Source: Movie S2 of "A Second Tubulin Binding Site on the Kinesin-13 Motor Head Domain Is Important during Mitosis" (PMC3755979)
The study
KLP10A is a motor-family protein that depolymerizes microtubules. Its head domain has the usual tubulin binding site and a second one, Kin-Tub-2, on the opposite side. The authors mutate Kin-Tub-2 and test the effects in vitro and in dividing Drosophila S2 cells.

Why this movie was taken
To follow tubulin within the mitotic spindle in live cells expressing GFP-α-tubulin (greyscale, the only channel shown). At time 0 a 488 nm laser bleached two thin rectangles, one across each half spindle, parallel to the spindle equator. Four cells, left to right: Control (mock dsRNA); KLP10A KD (dsRNA against the KLP10A coding sequence); WT rescue (endogenous KLP10A targeted by dsRNA, wild-type mRFP-KLP10A induced); KT2M rescue (same, but the induced protein carries K306A, K350A and K399A in Kin-Tub-2). Spinning-disc confocal, one frame every 5 s; printed clock 0 to 55 s. No scale bar. The caption says metaphase; the paper's results text mentions anaphase-A.

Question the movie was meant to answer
Do the bleached marks move over time, where and how fast, and does this differ between the four conditions?

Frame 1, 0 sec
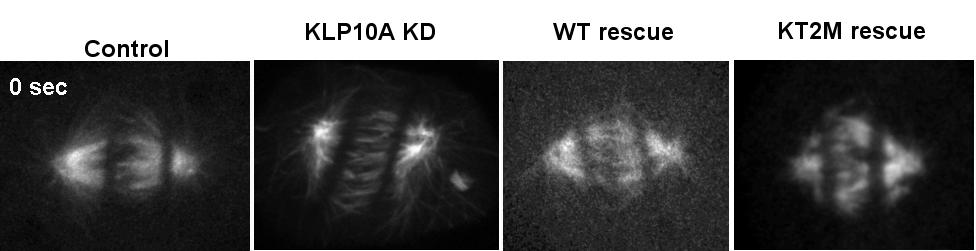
Each S2 cell has built a bipolar spindle, in which kinetochore fibres tie chromosomes (unlabelled here) to the poles among shorter-lived non-kinetochore microtubules. In other work on metaphase Drosophila spindles, tubulin adds at plus ends near the equator while the lattice slides poleward and is dismantled at minus ends, a conveyor called flux. KLP10A at the poles is thought to drive that minus-end loss, and in anaphase A the same loss helps reel chromosomes in.

The laser has silenced GFP on a stripe of each half spindle, presumably without cutting the microtubules, since poles and equatorial fibres remain aligned across the dark bands. Each band now tags a piece of lattice: if it travels poleward, that lattice is moving; if it fills in place, bleached subunits are being exchanged. Comparing the rescues asks whether transport needs Kin-Tub-2.

All eight marks are fresh, flanked by polymer on both sides. The knockdown cell carries long astral microtubules and a broad spindle with separate equatorial bundles, as expected when a depolymerase is missing. The control and both rescues have tapered poles and sparser asters, though the WT rescue is dim and noisy. One still cannot show flux, and without chromosomes it cannot separate metaphase from early anaphase.

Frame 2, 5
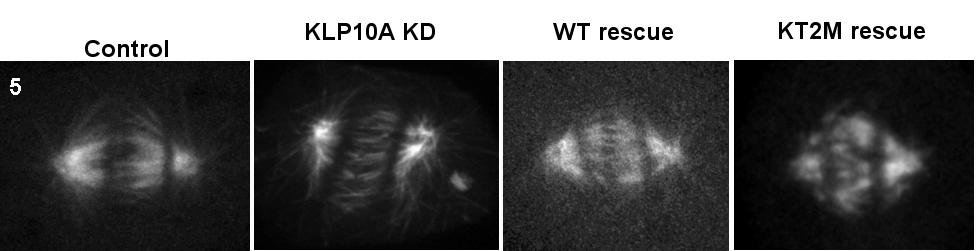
The spindles are already exchanging tubulin, before any poleward transport can be seen. In the control, the band in one half spindle has lost its crisp edges and faint fibres now cross it, while the band in the other half stays dark. The KT2M rescue shows the clearest refilling: one band is broken up by fluorescent polymer and the other looks narrower. Probably short-lived non-kinetochore microtubules are depolymerizing and regrowing from unbleached tubulin, leaving the residual darkness mainly in more stable kinetochore fibres.

The WT rescue's bands are less distinct too, though its noise makes that uncertain. The knockdown's bands remain dark and nearly unchanged, which may hint at slower exchange, but bleach depth could differ between cells.

No band has clearly changed its distance from its pole. Flux in S2 cells followed with bleached marks, about 0.9 µm per minute in metaphase (PMC5448806), would move a mark under 0.1 µm in 5 s, so this does not yet separate the conditions.

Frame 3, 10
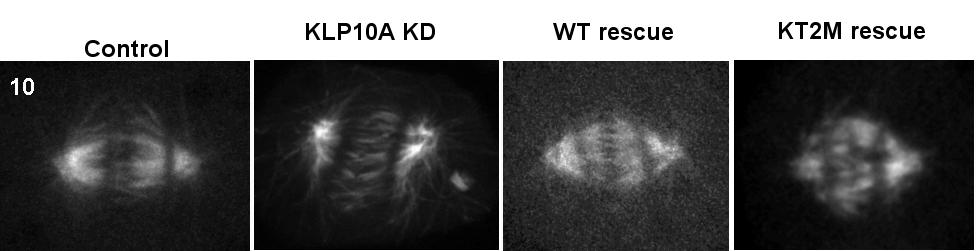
Turnover still dominates, but the control may be giving its first hint of poleward movement. In the half spindle whose band stayed dark, both the equatorial and the polar edge of the band now lie slightly nearer the pole than at 0 s. The band's centre has moved roughly 1.5% of the spindle's length, and part of that is drift of the whole spindle, so the step needs confirming. The blurred band in the other half fills further and loses contrast with the equatorial fibres.

The WT rescue's bands are becoming harder to pick out, and in the KT2M rescue fluorescent polymer further interrupts both bands while the darker one shifts slightly toward its pole. Filling fits regrowth of short-lived microtubules through the bleached zones, although focus and noise contribute.

The knockdown splits into two populations. Its central bundles still end at dark, unmoved bands, while curved fibres along the outer flank begin to cross one band. Exchange is therefore not slow everywhere without KLP10A; the central gaps probably mark stable kinetochore fibres.

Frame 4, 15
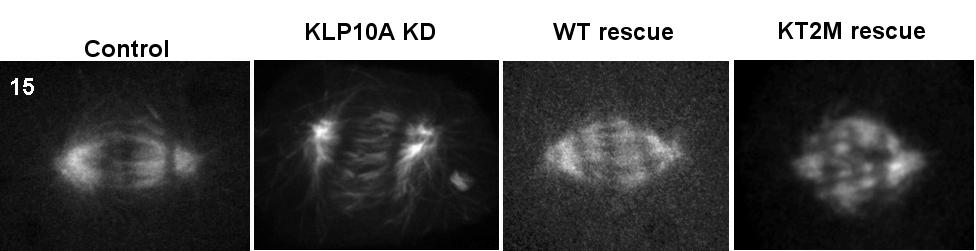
The control spindle is now carrying its bleached lattice poleward. In the half spindle whose band stayed dark, both the equatorial and the polar edge of the band have shifted toward the pole, together by about 2% of the spindle's length since the bleach, while the band keeps nearly its width. Filling in place would leave the band's centre where it was, so sliding of the lattice with loss at minus ends is the better reading. The band also grows shallower, which shows exchange running alongside transport.

The KT2M rescue behaves similarly in one half spindle: its residual dark gap and the bundle on the gap's equatorial side both move toward the pole, by more than the pole itself drifts. The WT rescue's bands have filled so far that their edges are hard to follow, though both lie slightly nearer their poles than at 0 s.

The knockdown's central gaps hold their place, which fits a slow-moving lattice without KLP10A. Its outer curved fibres continue to refill.

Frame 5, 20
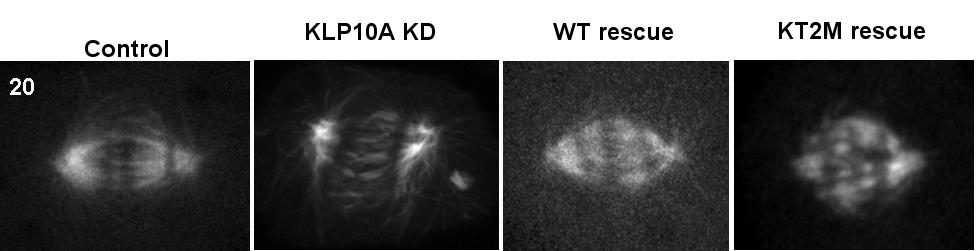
The control spindle keeps closing the band that had stayed dark while that band creeps poleward. Fluorescent polymer partly bridges it, so exchange is filling the mark, but the equatorial edge again advances slightly and the remaining dark trace still lies nearer the pole than it began. Exchange and flux are therefore both acting on these microtubules, and in this interval exchange makes the larger visible change.

The WT rescue's marks are less lost than I suggested: patchy residual gaps still separate polar from equatorial polymer in both half spindles. The dimmer strip at its equator lies between the two half spindles, probably where chromosomes sit and kinetochore fibres end, so it should not be counted as a bleach mark.

The KT2M rescue shows the same image as at 15 s, so its lack of change says nothing about its microtubules. In the knockdown, curved outer fibres now run across much of one bleached band, yet gaps beside the central bundles persist. This again separates a dynamic outer set from stable central fibres with little transport.

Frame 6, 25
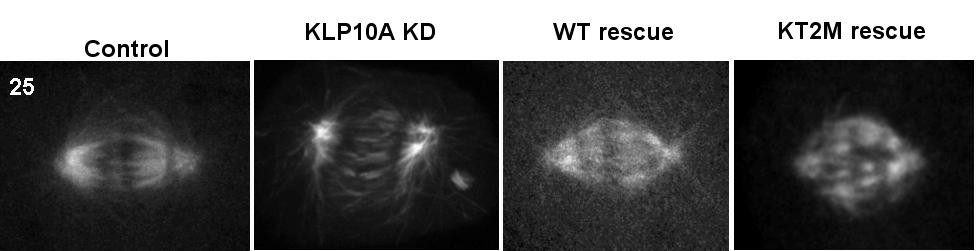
The KT2M rescue spindle is carrying polymer poleward in one half while its bundles remodel. The remaining dark gap in that half fills a little, and the large bundle on the gap's equatorial side advances visibly toward the pole. The previous image of this cell was a repeat, so this step probably spans about 10 s. The gap has moved about 4% of the spindle's length since the bleach, roughly twice the drift of its own pole, which argues for lattice sliding in a cell whose induced KLP10A lacks a working Kin-Tub-2. The opposite half shows little shift.

In the control, the dark trace narrows as its equatorial edge advances again, and the polar cap beyond it dims. Bleached lattice reaching the cap, minus-end loss and exchange could all contribute. The WT rescue's residual gaps are noisy, yet both now lie nearer their poles than at 0 s.

The knockdown's central gaps persist. One has edged poleward with its bundles, but its pole has moved outward almost as far, so its lattice gains little on the pole.

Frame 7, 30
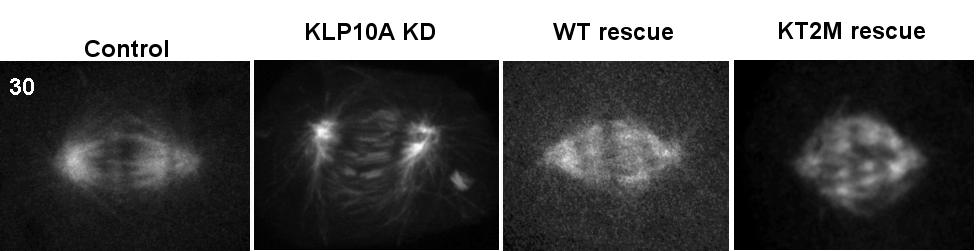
The WT rescue spindle still keeps some bleached lattice in both half spindles, and this lattice has drawn apart since the bleach. Single steps are lost in noise, but each residual gap now sits about 2% of the spindle's length nearer its own pole than at 0 s, while the poles have not separated. Opposite movement in the two halves cannot be whole-spindle drift, so poleward flux is the likely cause. The equatorial strip stays between the half spindles, consistent with fibres ending at chromosomes.

In the control, fluorescent polymer runs almost continuously from the equatorial fibres into the polar cap. The faint remaining dip has travelled about 3.5% of the spindle's length in 30 s; if the spindle is near the 8.6 µm reported for S2 cells (PMC3080273), that is roughly 0.6 µm per minute.

The KT2M rescue's gap and neighbouring bundle continue toward one pole. The knockdown's central gaps have gained little or nothing on their poles, so it is the cell in which transport looks weakest.

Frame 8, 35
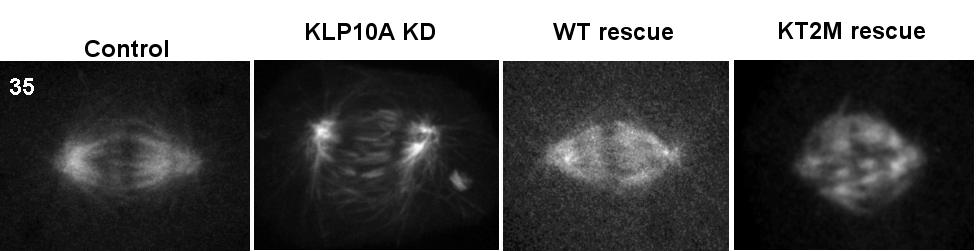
The WT rescue spindle is refilling its bleached lattice as the remnants shift poleward. In one half spindle, the gap beside the polar cap is now bridged by fluorescent polymer, probably from short-lived microtubules regrowing through it. In the other half, the faint residual dip lies nearer its pole than at the bleach, and the polymer beyond it concentrates at the pole. The pole itself has not moved outward, so sliding with minus-end loss is a reasonable reading over the whole record, although this single noisy step could not establish it.

The KT2M rescue's bundles merge and brighten in places, and its dark gap advances further toward one pole while the opposite half changes little. The control keeps nearly continuous fibres, with only a trace of its mark left.

The knockdown's central gaps keep much of their contrast and gain little on their poles, consistent with little flux, while its outer curved fibres now span the bleached zones. Slow turnover is thus confined to the central gaps.

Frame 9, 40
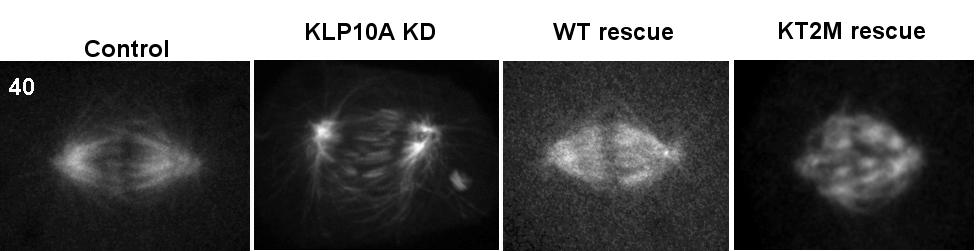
The WT rescue spindle has nearly finished refilling its bleached lattice. Tubulin fluorescence is now more even from each pole to the equatorial strip, and the spindle as a whole looks brighter, so focus may be changing too. Steady pole spacing and a strip that does not widen give no sign of spindle elongation or chromosome separation, although chromosomes are unlabelled.

The knockdown keeps dark gaps beside its central bundles. Toward one pole, the gap and the bundle ends have crept poleward by a few percent of the spindle's length, but that pole has moved outward by a similar small amount; toward the other pole, neither has moved appreciably. The lattice therefore gains little on the poles, as expected if KLP10A normally removes minus ends there. In other S2 work, KLP10A depletion cut anaphase flux from about 0.9 to 0.3 µm per minute (PMC5372008).

The KT2M rescue still carries a readable mark: its dark gap has moved further toward one pole than that pole has drifted. The control's mark is almost lost.

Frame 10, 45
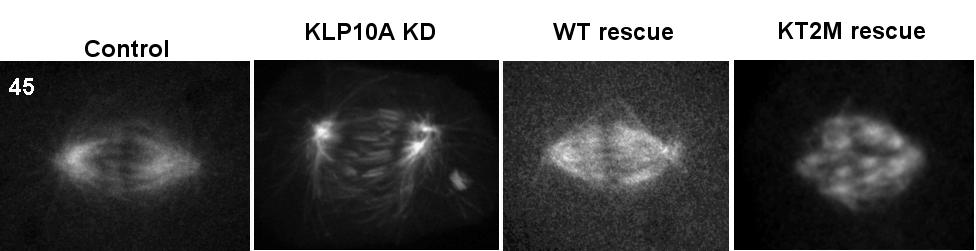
The WT rescue spindle holds its form with its bleached lattice almost fully refilled. The strip between the half spindles keeps its contrast with the polymer on either side, and both polar foci keep their spacing. Separating kinetochore fibres should have opened the strip, so this spindle still gives no sign of anaphase. A faint arch of fibres outside the main body, barely detectable 5 s ago, is a little clearer, probably microtubules from the two poles meeting beside the spindle. This cell can no longer report transport reliably.

The knockdown again keeps its central bundles and dark gaps, with almost no further change in their distance from the poles, extending the evidence for little flux without KLP10A. The KT2M rescue's bundles reshape slightly, and the remaining dark gap in one half still lies well poleward of where it was bleached. The mutant cell thus does not resemble the knockdown in transport, but a single cell cannot show that Kin-Tub-2 is dispensable. The control is essentially unchanged.

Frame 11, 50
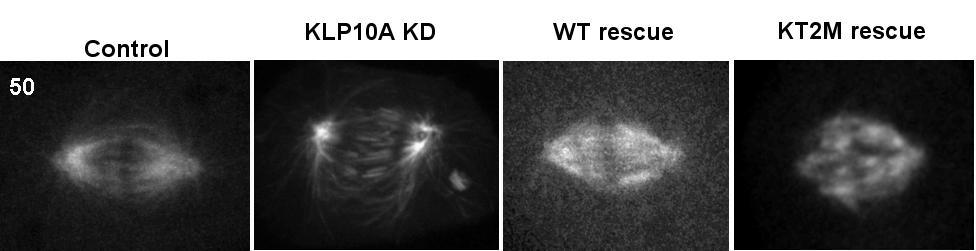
The WT rescue spindle is holding its length and its two half spindles, while the finer polymer around it comes and goes. The faint arch beside the main body has disappeared, and the bright focus at one pole has dimmed without the pole itself clearly moving. Short-lived microtubules can shrink away within seconds, but a slight focus change would explain both losses at once, so I would not read the dimming as minus-end depolymerization. The dim equatorial strip is still distinct and no wider, so chromosome separation still has no support.

The knockdown's central gaps and bundles again barely change relative to their poles. In one half the bundles have moved slightly more than the pole over the whole record, so a small residual flux remains possible.

The KT2M rescue's faint remaining gap edges further toward one pole as nearby bundles change outline, adding to the case for transport in that half spindle. The control barely changes and no longer has a mark to follow.

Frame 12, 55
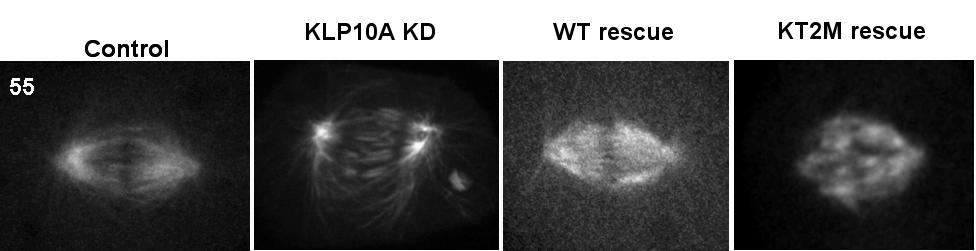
The spindles end the record with polymer turning over inside a nearly fixed outline. In the WT rescue, tubulin fluorescence in one half spindle spreads a little more evenly between pole and equator. Its pole stays put and the equatorial strip is no wider, so anaphase still has no support. The control and knockdown barely change, and the KT2M rescue repeats its previous image, so its final 5 s cannot be judged.

Over 55 s, the conditions differ in whether the marks gain on their poles. The control's darker mark travelled poleward as it filled. The KT2M rescue's did so clearly in one half spindle, and the WT rescue's moved apart by a smaller, noisier amount. The knockdown's central gaps hardly gained on their poles, although its outer fibres refilled. This fits KLP10A supporting flux, with other minus-end loss perhaps leaving a little. The mutant cell moves its lattice at least as visibly as the WT rescue, so this movie gives no sign that flux needs Kin-Tub-2, but one cell per condition cannot exclude a partial role.

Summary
Metaphase-like spindles keep nearly constant length while their tubulin turns over and, in most cells, slides poleward. At 0 s each half spindle carried a dark bleached band. In the control, one band was mostly filled by 15 s; the other moved toward its pole as it filled and was nearly gone by 30 s. The WT rescue's bands also filled, largely by 40 s, and their remnants drew apart. The KT2M rescue filled one band by about 15 s, while a dark gap in the other half travelled poleward and stayed readable to about 50 s. The knockdown kept dark gaps beside its central bundles to 55 s, but its outer curved fibres began refilling within 10 s and spanned the bands by about 30 s, so its turnover was slow only regionally. Poles drifted by a few percent of spindle length at most, with no clear elongation. The KT2M images at 20 and 55 s repeat those before them.

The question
Yes in part: marks move poleward, least in the knockdown. By 30 s the control's darker mark had moved about 3.5% of spindle length, both edges shifting, which filling in place does not produce. The spacing between paired marks grew by about 7% of spindle length in the control, 4% in the WT rescue (noisy), 6% in the KT2M rescue and 1.6% in the knockdown; slight pole separation accounts for most of the knockdown value and little of the KT2M value. Without a scale bar, speeds are rough: if the control spindle is about 8.6 µm long (PMC3080273), its marks moved near 0.6 µm per minute, within published S2 bleach-mark rates. In other S2 work KLP10A depletion cut anaphase flux from about 0.9 to 0.3 µm per minute (PMC5372008). Flux in the KT2M cell thus looks at least comparable to WT rescue, giving no sign that it requires Kin-Tub-2, but one cell per condition cannot settle this.

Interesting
1. The knockdown's outer fibres refill while gaps beside its central bundles persist. These may be dynamic interpolar microtubules and stable kinetochore fibres. Moderately sure of the pattern, less of the identities. Test: label kinetochores and measure recovery by region, correcting for bleach depth.

2. A compact tubulin-rich body sits outside the knockdown spindle, apparently unconnected to a pole, throughout the movie. It may be a midbody remnant or a stable detached bundle. Its presence is certain, its identity a guess, and one cell cannot link it to KLP10A loss. Test: label a midbody protein such as Pavarotti, and count such bodies across conditions.

3. The KT2M spindle is rounder, with thick, blotchy bundles. One large bundle travels about a tenth of the spindle's length toward a pole, while the opposite half shifts far less. Uneven flux between half spindles is possible, but drift and bundles moving in focus could contribute. Moderately sure of the movement, low confidence in its cause. Test: track marks relative to labelled centrosomes and kinetochores in many cells matched for mRFP level.

